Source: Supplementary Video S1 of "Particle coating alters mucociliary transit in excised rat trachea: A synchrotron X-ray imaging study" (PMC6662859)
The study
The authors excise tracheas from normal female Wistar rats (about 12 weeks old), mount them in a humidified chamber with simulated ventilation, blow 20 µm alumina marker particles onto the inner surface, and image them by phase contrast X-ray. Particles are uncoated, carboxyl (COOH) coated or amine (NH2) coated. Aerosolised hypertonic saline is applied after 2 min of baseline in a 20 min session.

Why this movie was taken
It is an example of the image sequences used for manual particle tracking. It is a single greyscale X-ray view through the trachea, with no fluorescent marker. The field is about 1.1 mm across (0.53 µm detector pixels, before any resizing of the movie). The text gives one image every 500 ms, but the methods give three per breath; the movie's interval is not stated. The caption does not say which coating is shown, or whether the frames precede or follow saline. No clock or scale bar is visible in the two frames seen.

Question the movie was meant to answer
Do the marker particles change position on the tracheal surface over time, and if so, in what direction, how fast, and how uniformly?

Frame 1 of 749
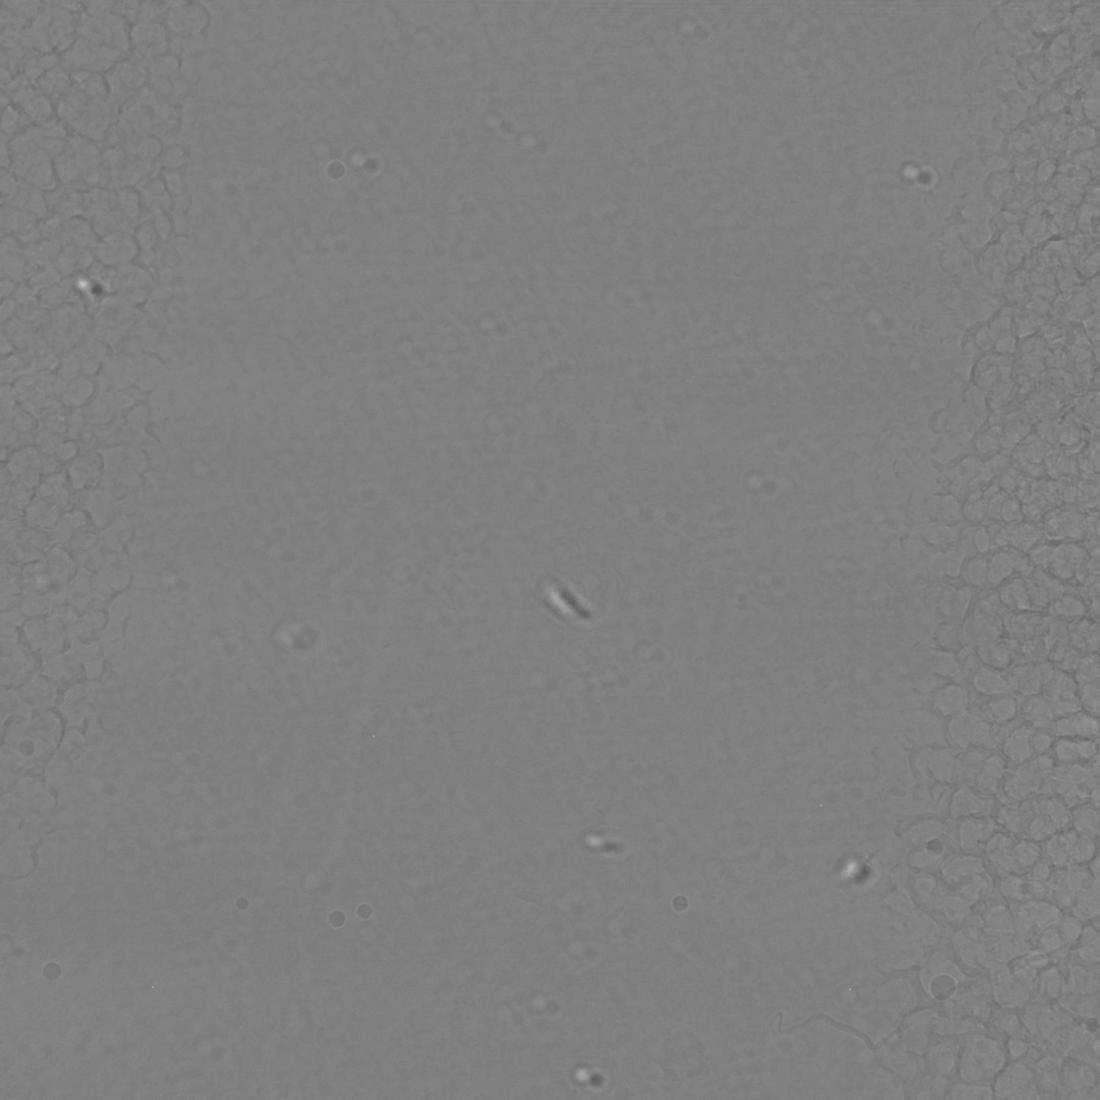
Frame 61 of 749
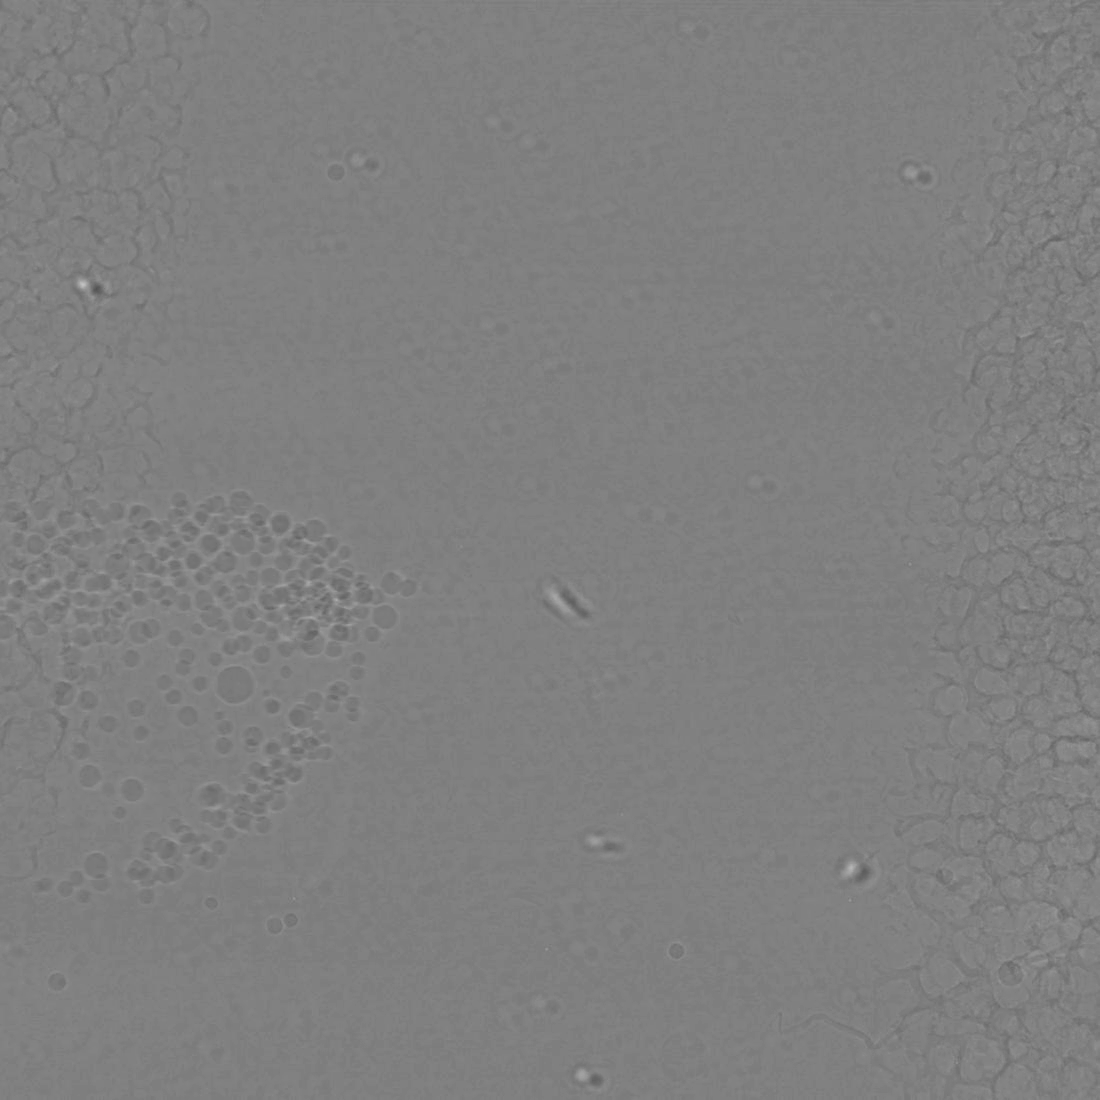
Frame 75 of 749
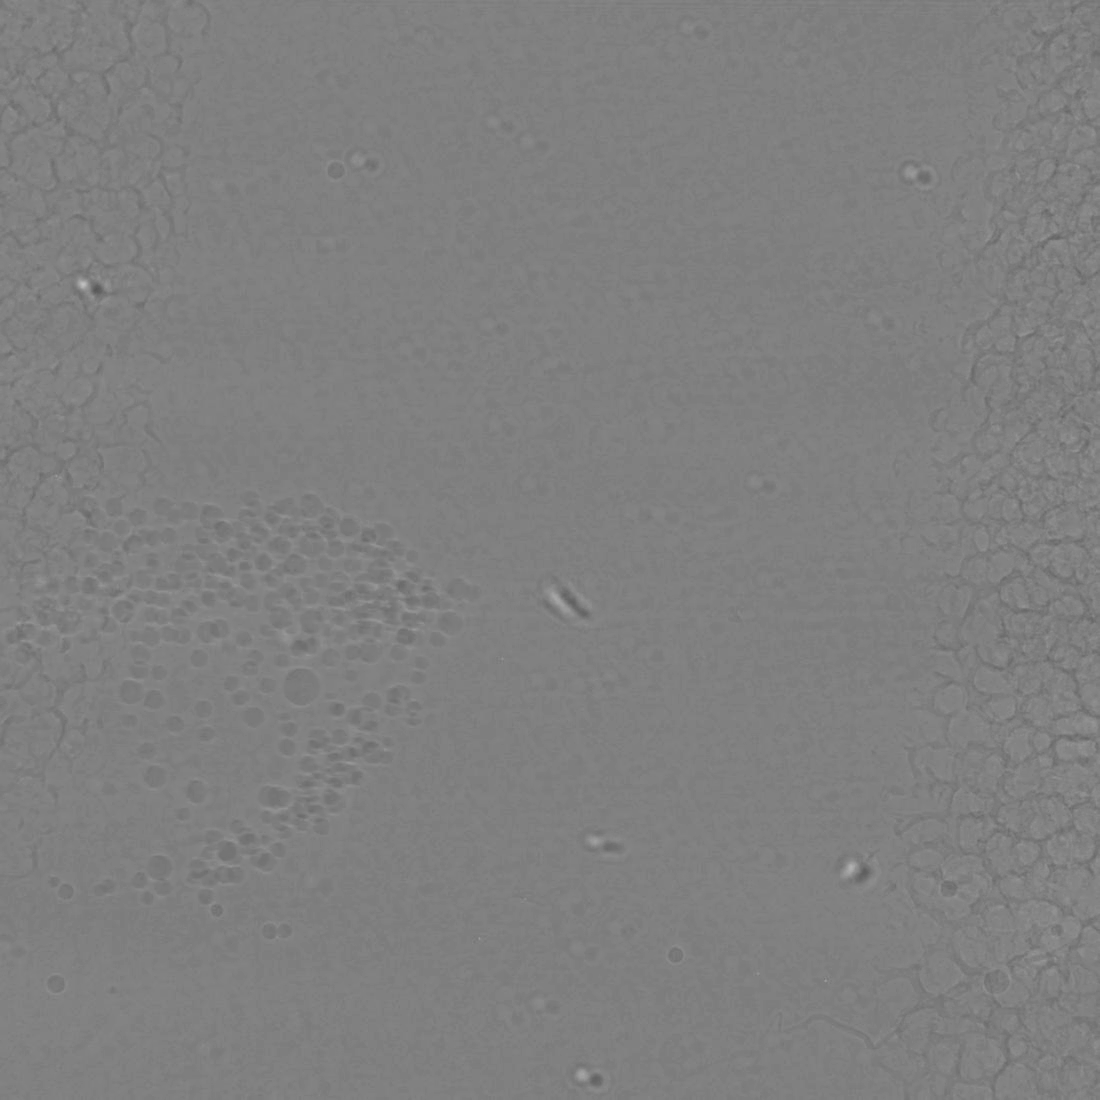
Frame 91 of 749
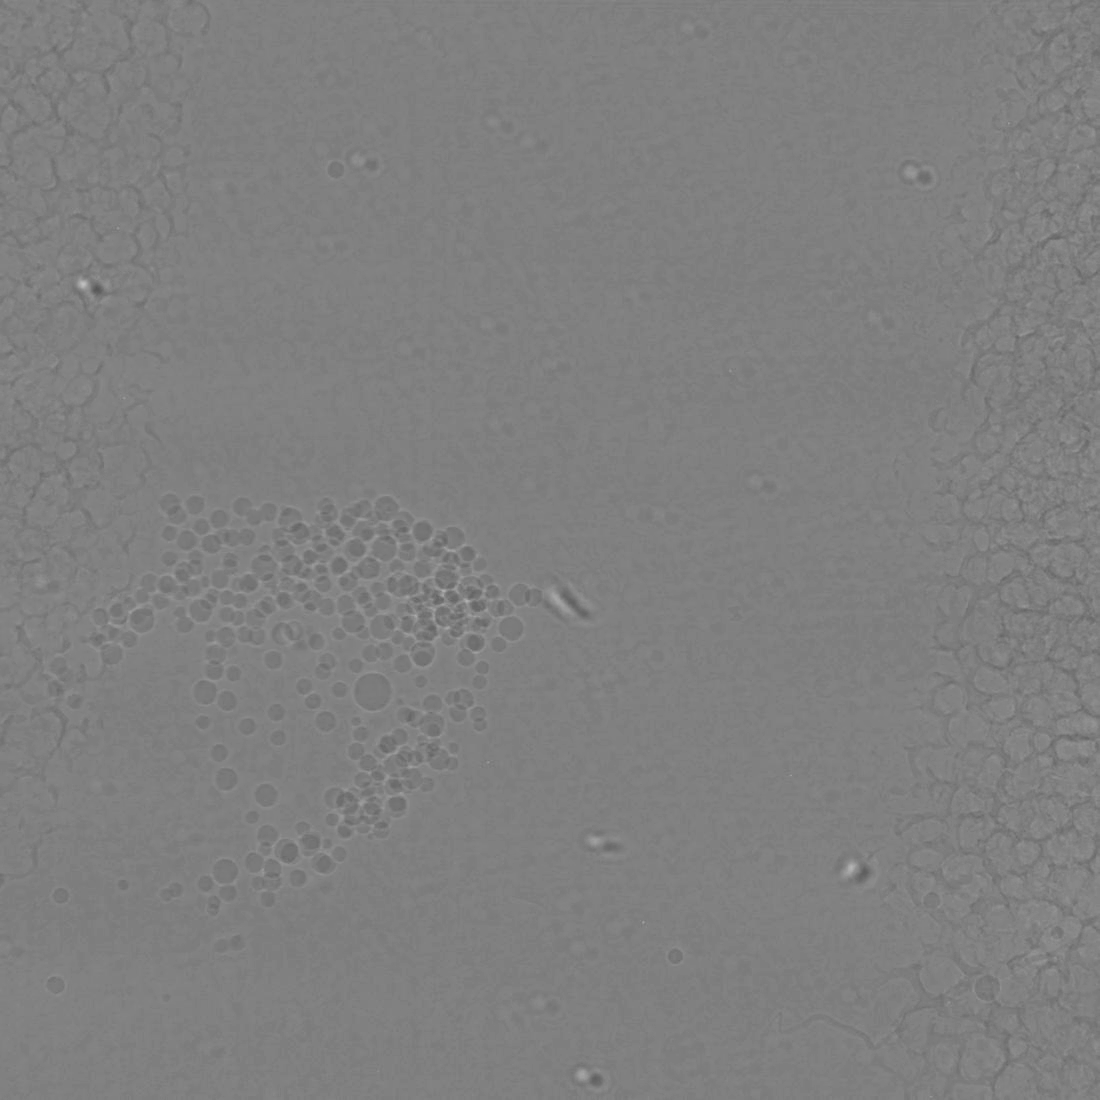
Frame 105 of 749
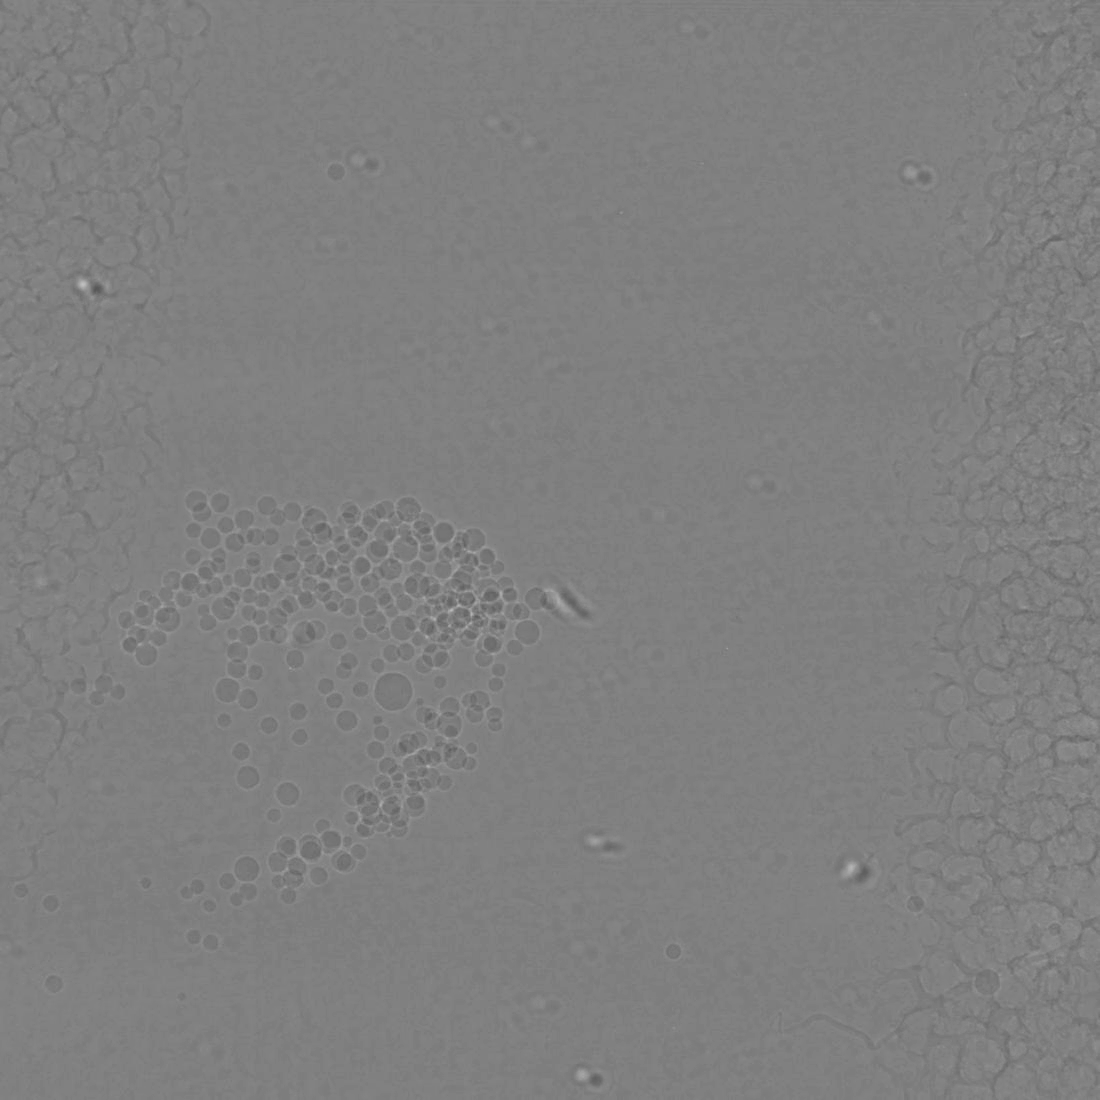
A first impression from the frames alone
The longest drifts outside the raft run against it, and this began before the raft arrived. Seen: the close pair moved toward the flank from which the load would come, mostly before it arrived (about 43 µm by frame 21, then about 20 µm by frame 42). It paused during the arrival and moved the same way again by frame 91. The largest late drifts, from frame 421 on, also have a backward component, and late in the movie the lower arm slides partly that way. So the backward drift cannot simply be a return flow created by the raft. Inference: the local native stream may run opposite or obliquely to the raft, making its forward advance an imposed displacement and its later loosening recapture by the native stream. Against this, several singles moved forward or held still.

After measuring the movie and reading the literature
Stray particles drift opposite to the airflow-pulsed raft
In one movie of an excised rat windpipe, a patch of marker particles surged one way in breath-timed steps that faded, while 8 of the 10 stray particles that could be tracked late in the lower strip of the view drifted slowly the other way (2 held still), and the lower part of the patch turned that way too; the cause was not tested.

The cause of the backward drift could not be tested: the movie does not mark the larynx, there is no second movie, and no run without a raft or ventilation. What follows is one raft in one trachea.

The first reader was right that stray particles tend to go against the raft, but the details need correcting. The movie holds 50 distinct images, and tissue position repeats every third one, which fits three images per breath. Late drifts were therefore measured at the same breath phase.

Before the raft, 3 of 6 particles moved backward, all in one local group. The close pair moved about 47 and then 20 µm back, came 14 µm forward before the raft was visible, then went back again and nearly stalled. Between arrival and frame 301, 5 of 7 singles crept backward, 1 went forward and 1 changed little before leaving.

Late in the movie, 8 of 10 distinct singles in the lower strip moved backward at 2-9 µm/s and 2 held still; one more, seen in an overlay, moved at about 15 µm/s. None of the 4 higher singles moved backward. So position matters, rather than being alone: velocity changes smoothly with height and reverses inside the raft near y 730. The lower arm slides backward while the upper part creeps forward.

The raft behaves like a load pushed by flow. It entered over several hundred µm in one interval, then advanced in fading steps that peaked in the same breath interval in 13 of 14 breaths from image 8. The exception is its 69 µm retreat at frame 301, together with an abnormal tissue excursion. Four matched singles moved at most about 10 µm then, but one small single jumped back about 66 µm and a large one shifted down. The small one had earlier moved forward and afterwards drifted backward, so recoil remains a serious rival.

The paper's heat-maps put the larynx left, and flow entered from that end. If the movie shares this orientation, the raft was pushed lungward and the strays drifted larynxward, mostly below published rat clearance speeds. The stated refutation is then not met, but ciliary drive is inferred. A swirl, gravity and overlapping walls are not excluded.

All seven figures were viewed. The paper reports mixed directions, not this pattern. Airflow-driven mucus motion with recoil (PMC13178651) is the nearest known result. This is a new case of known kinds; its practical point is that rafts and single particles may report different processes.

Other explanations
A) Recoil or return flow from the raft or the frame-301 pulse. For: mucus recoils after air pulses (PMC13178651); the lower arm turns backward only after frame 301; one small single did the same. Against: the pair and neighbour moved backward before the raft was visible, 5 of 7 singles drifted backward before frame 301, and some particles about 200-480 µm ahead of the tip also drift backward late. About 0.2 as main cause.
b) Local swirl. For: a smooth turn from forward at the top, down at the tip, to backward below; swirls occur in cultured bronchial epithelium (PMC5799192). Against: no tracers close the circle and the left side moves down, not up. About 0.15.
c) Gravity drainage. For: a downward part of about +1 to +6 µm/s in most lower singles, and a horizontal beam (Fig. 7b). Against: does not give the leftward part. Contributor only; about 0.1.
d) Two tracheal walls overlapping in projection. Could place raft and some singles on different surfaces. The reversal inside the raft argues against it as the whole cause. Not excluded.
e) Tissue drift, breathing aliasing or false links. Same-phase images used; tissue drift is 10-100 times too small. About 0.03 for the late field.
f) Chance in few particles. Plausible for the pre-raft claim (3 of 6, one group) and weakly for 8 of 10 neighbouring singles; poor for the lower arm (65-72 tracks per phase), though neighbours in a raft move together.

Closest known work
Nearest: PMC13178651 (opened, passages): airflow pulses at tidal rates move embedded beads in the airflow direction, followed by recoil, without cilia. Same: breath-scale gas-liquid transport beside ciliary transport. Differs: culture and mouse clearance; opposed motion in one field not seen in the passages. What is left as new is only the direct view of both directions in one 1.1 mm field of rat trachea, with the reversal running through a raft.
PMC6662859 (source, opened): directional scatter in pooled heat-maps; opposed motion and pulsing not analysed.
PMC5434541 (opened, passages; same group, excised pig and sheep trachea): bulk motion cranial with lateral bias, high variability; no raft against singles.
PMC5799192 (opened, passages): mucus swirls in human bronchial cultures; precedent for rival b.
PMC9151774 (opened, passages): rat trachea X-ray imaging; says fluids move alveolar-ward in inspiration.
PMC4797188 (search abstract only): inspiratory flow can displace mucus lungward.

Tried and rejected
Tissue drift and breathing aliasing as the cause. All-image linking of isolated points: fragmented, picked up cartilage and flat-field specks; replaced by same-phase linking. 'Isolation decides direction': rejected for location. 'The pair paused on arrival': it had already reversed by +14 px. 'All singles ignore the frame-301 jump', held in my first draft: withdrawn, since at least one small single shared it and a large one shifted down. 'The largest step is always in one breath interval': corrected to 13 of 14 breaths. Naming each phase as inspiration, PIP or PEEP: ambiguous. Raft retreat as native recapture: most of it is one jump with a tissue excursion. Some nearest-neighbour chains in a check switch particles and were not used for rates.

